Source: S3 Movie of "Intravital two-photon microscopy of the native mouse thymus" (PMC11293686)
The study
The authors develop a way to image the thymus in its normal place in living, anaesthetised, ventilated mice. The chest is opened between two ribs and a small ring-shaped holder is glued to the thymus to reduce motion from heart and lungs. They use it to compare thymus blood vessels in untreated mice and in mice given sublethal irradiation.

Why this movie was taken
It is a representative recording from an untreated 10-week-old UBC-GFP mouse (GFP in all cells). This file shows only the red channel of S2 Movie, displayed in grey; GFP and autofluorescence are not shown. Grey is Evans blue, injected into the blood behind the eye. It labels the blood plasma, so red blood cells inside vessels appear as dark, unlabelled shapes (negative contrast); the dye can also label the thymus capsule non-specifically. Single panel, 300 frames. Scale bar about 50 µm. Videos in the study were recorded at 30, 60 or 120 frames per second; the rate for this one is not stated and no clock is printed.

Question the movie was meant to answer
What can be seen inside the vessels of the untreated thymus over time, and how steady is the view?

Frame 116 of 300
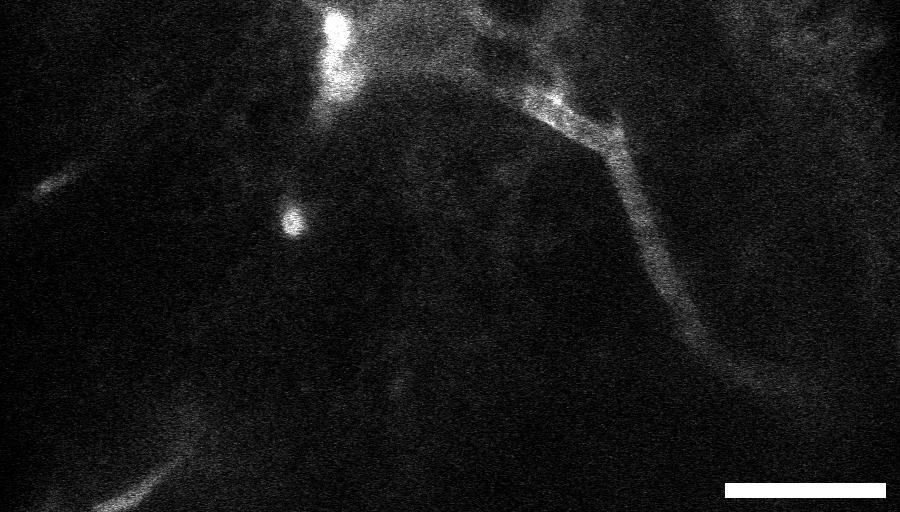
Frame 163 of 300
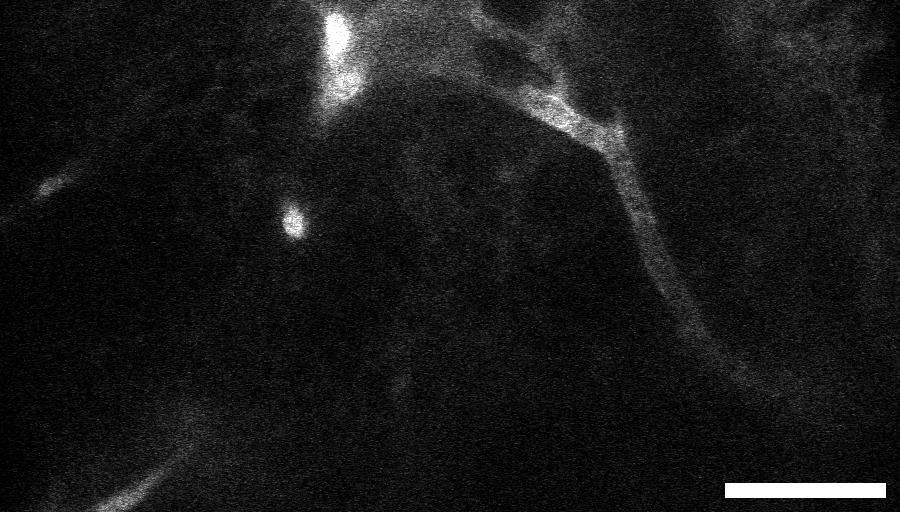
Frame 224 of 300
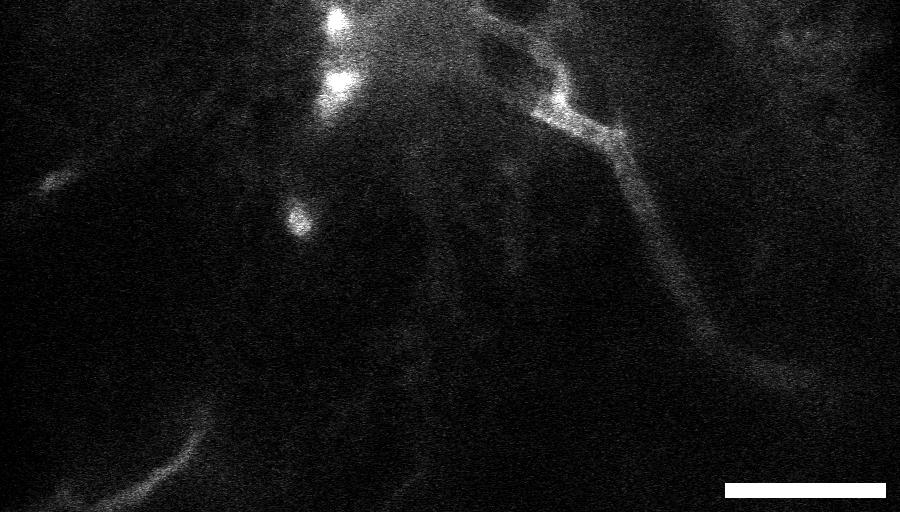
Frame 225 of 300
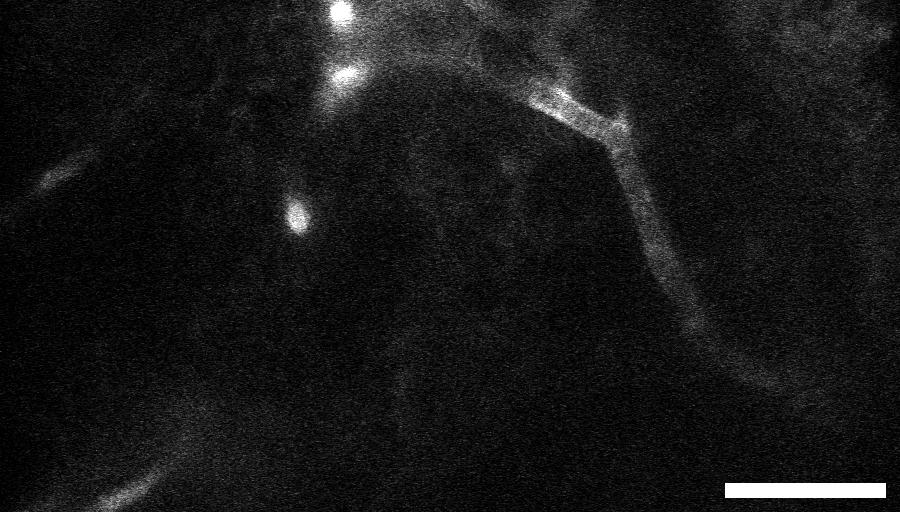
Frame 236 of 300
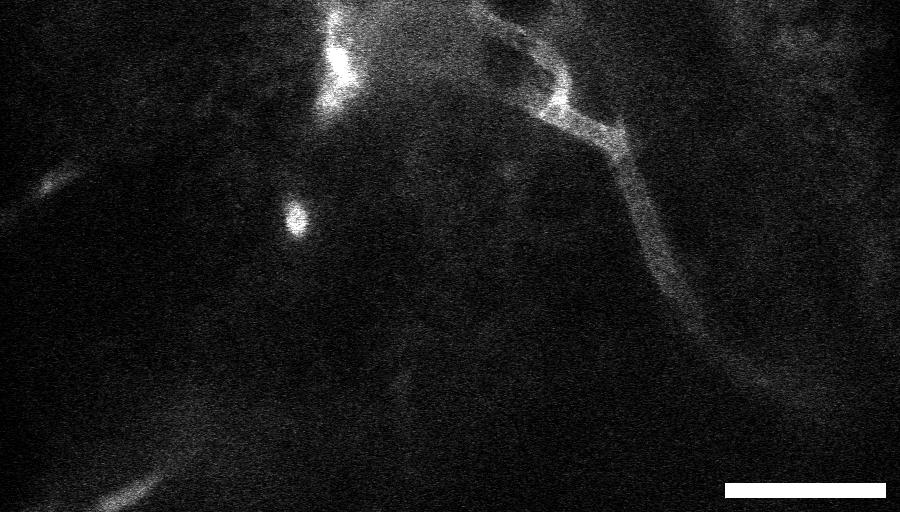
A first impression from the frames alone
The vessel seems to be plugged in one place for about 90 frames before the slow dark gap starts to move. The notes start the dark gap at about frame 208, but the kymograph suggests an earlier phase. Slanted dark streaks, probably red cells, cross the vessel up to about frame 115. From about 118 to 205 a nearly stationary step divides it: a greyer stretch on the inflow side and an almost streak-free, plasma-bright stretch downstream. The slow gap then starts from that step at about 205-210. A leukocyte lodged there would do this by holding red cells back, letting plasma past, and then releasing with packed red cells around or behind it. Saturation downstream could hide streaks, and a depth change could create the step. If real, this is an arrest-and-release event in a thymic vessel in its normal place, starting before the capillary slowdown at about frame 180.

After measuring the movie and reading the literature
White-cell-like blob lingers in a thymus vessel
In one small vessel of one living mouse thymus, a green, cell-sized object lingers near a junction for about 100 frames without stopping red cells just beyond it, then moves on, and flow there becomes much slower while a nearby capillary also slows, so the cause of the slowing is open.

Two tests went against the finding as written. Red cells keep streaming just downstream of the 'plug': streaks beat a shuffled null in all ten windows, at 10-12 px/frame throughout 118-222 (weakest at 118-145), no slower than before. And the lobe limb feeding the junction shows clear streaks during the pause. The stretch looked empty mainly because much of it is clipped white. A block of the tail limb alone cannot be judged, since its signal is near null.

The other half of the guess holds. The partner movie S2 gives the GFP channel of the same recording. A green object about 5-6 um across is undetected in frames 1-60, faint at the junction from about 61-80, strong from 111, creeps at 0.17 px/frame until 195, then travels up the vessel at 1.17 px/frame and is gone by 259-270. None of 661 control points in the field ever reached its brightness of 15.7-23.2 (maximum 13.4), though the event bins were chosen after seeing the track and the earliest frames are near the control limit. Colour leakage is unlikely: blue does not follow, and a later dark gap carries no green. Tissue motion is small and mainly periodic. A white cell is the simplest identity, but no marker shows it.

What happens next is less certain. Once the cell reaches the upper end, streak speed in this vessel falls from 10 to 2 px/frame (223-243) and recovers only to 3-4. But the right-hand capillary slows too, from 15 to 10 and then 8, and the bright segment from 12 to 8 to 6. These vessels may be in series with this one, or perfusion may be falling generally. The event vessel dips more, and a dark gap trails the cell, so a contribution from the cell is plausible; it is not shown. The reported earlier capillary slowdown near 180 was not found.

This is one object in one vessel of one recording, with no independent repeat; S4 is too motion-dominated to test. At 30 fps, not stated for this movie, frames 61-195 would last about 4.5 s. The source text and all its figures do not report it. The nearest papers opened describe brief or leukocyte-linked stalls in brain capillaries; what remains new is seeing such a pause in the native thymus, with red cells still passing.

The deciding next step is raw 16-bit data with the frame rate, red-cell counts in both limbs and a distant vessel, and leukocyte and progenitor labels in more mice.

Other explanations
1. Full plug holding red cells at the step in 118-205 (first reader): step and cell coincide, but streaks continue downstream at 10-12 px/frame in 4 of 4 windows in 118-222 and in the lobe limb. Probability 0.1. Partial block of only the tail limb: tail signal is near null, cannot be judged; 0.35.
2. General fall in perfusion causing the late slowing, with the cell a passenger: for, the right capillary and bright segment slow from about frame 201; against, the event vessel falls about five-fold against about 1.5-fold at 223-243. 0.35.
3. Crosstalk or compression: against, GFP-negative second gap, blue, regression residual. 0.05.
4. Depth or tissue motion: registered shifts SD 0.4 and 1.0 px, mainly periodic, while the blob moves about 60 px. 0.05.
5. Perivascular cell: against, it travels along the lumen at about 1.2 px/frame with a dark gap trailing. 0.07.
6. Platelet or red-cell clump: no marker; 0.1.

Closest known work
Nearest opened: PMC10495839 (opened, passages), brief capillary stalls in mouse brain, most under 8 s; same brief scale, but brain and stalled capillaries, and no tracked cell in the passages read. PMC8962364 (opened, passages): leukocyte plugging as a contributor to capillary stalling in brain; same kind of cause, other organ and condition. PMC11293686 (opened): the source, event not reported. Not opened, search text only: PMC11710454 (neutrophils stalling about 2% of brain capillaries in Alzheimer's model mice), PMC4980457 and PMC9071265 (thymic portal endothelium and progenitor homing). Left as new: one GFP+ cell seen pausing in a vessel of the native mouse thymus with red cells still passing; searches showed no such live record, but were limited to titles and abstracts.

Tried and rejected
Crosstalk (red/blue regression and a GFP-negative second gap); motion; lag-1 covariance as a streak count, mixes motion and saturation; broad-band lag correlation, motion-dominated near lag 0, replaced by row-common removal with shuffled and reversed nulls. S4 GFP scan, motion-dominated. Earlier claim that the cell alone causes a five-fold slowing: narrowed after the right-hand capillary was found to slow too. The first reader's capillary slowdown 'at about 180' was not seen: the upper capillary stays at 15 px/frame to 173-200 and slows from 201-222.

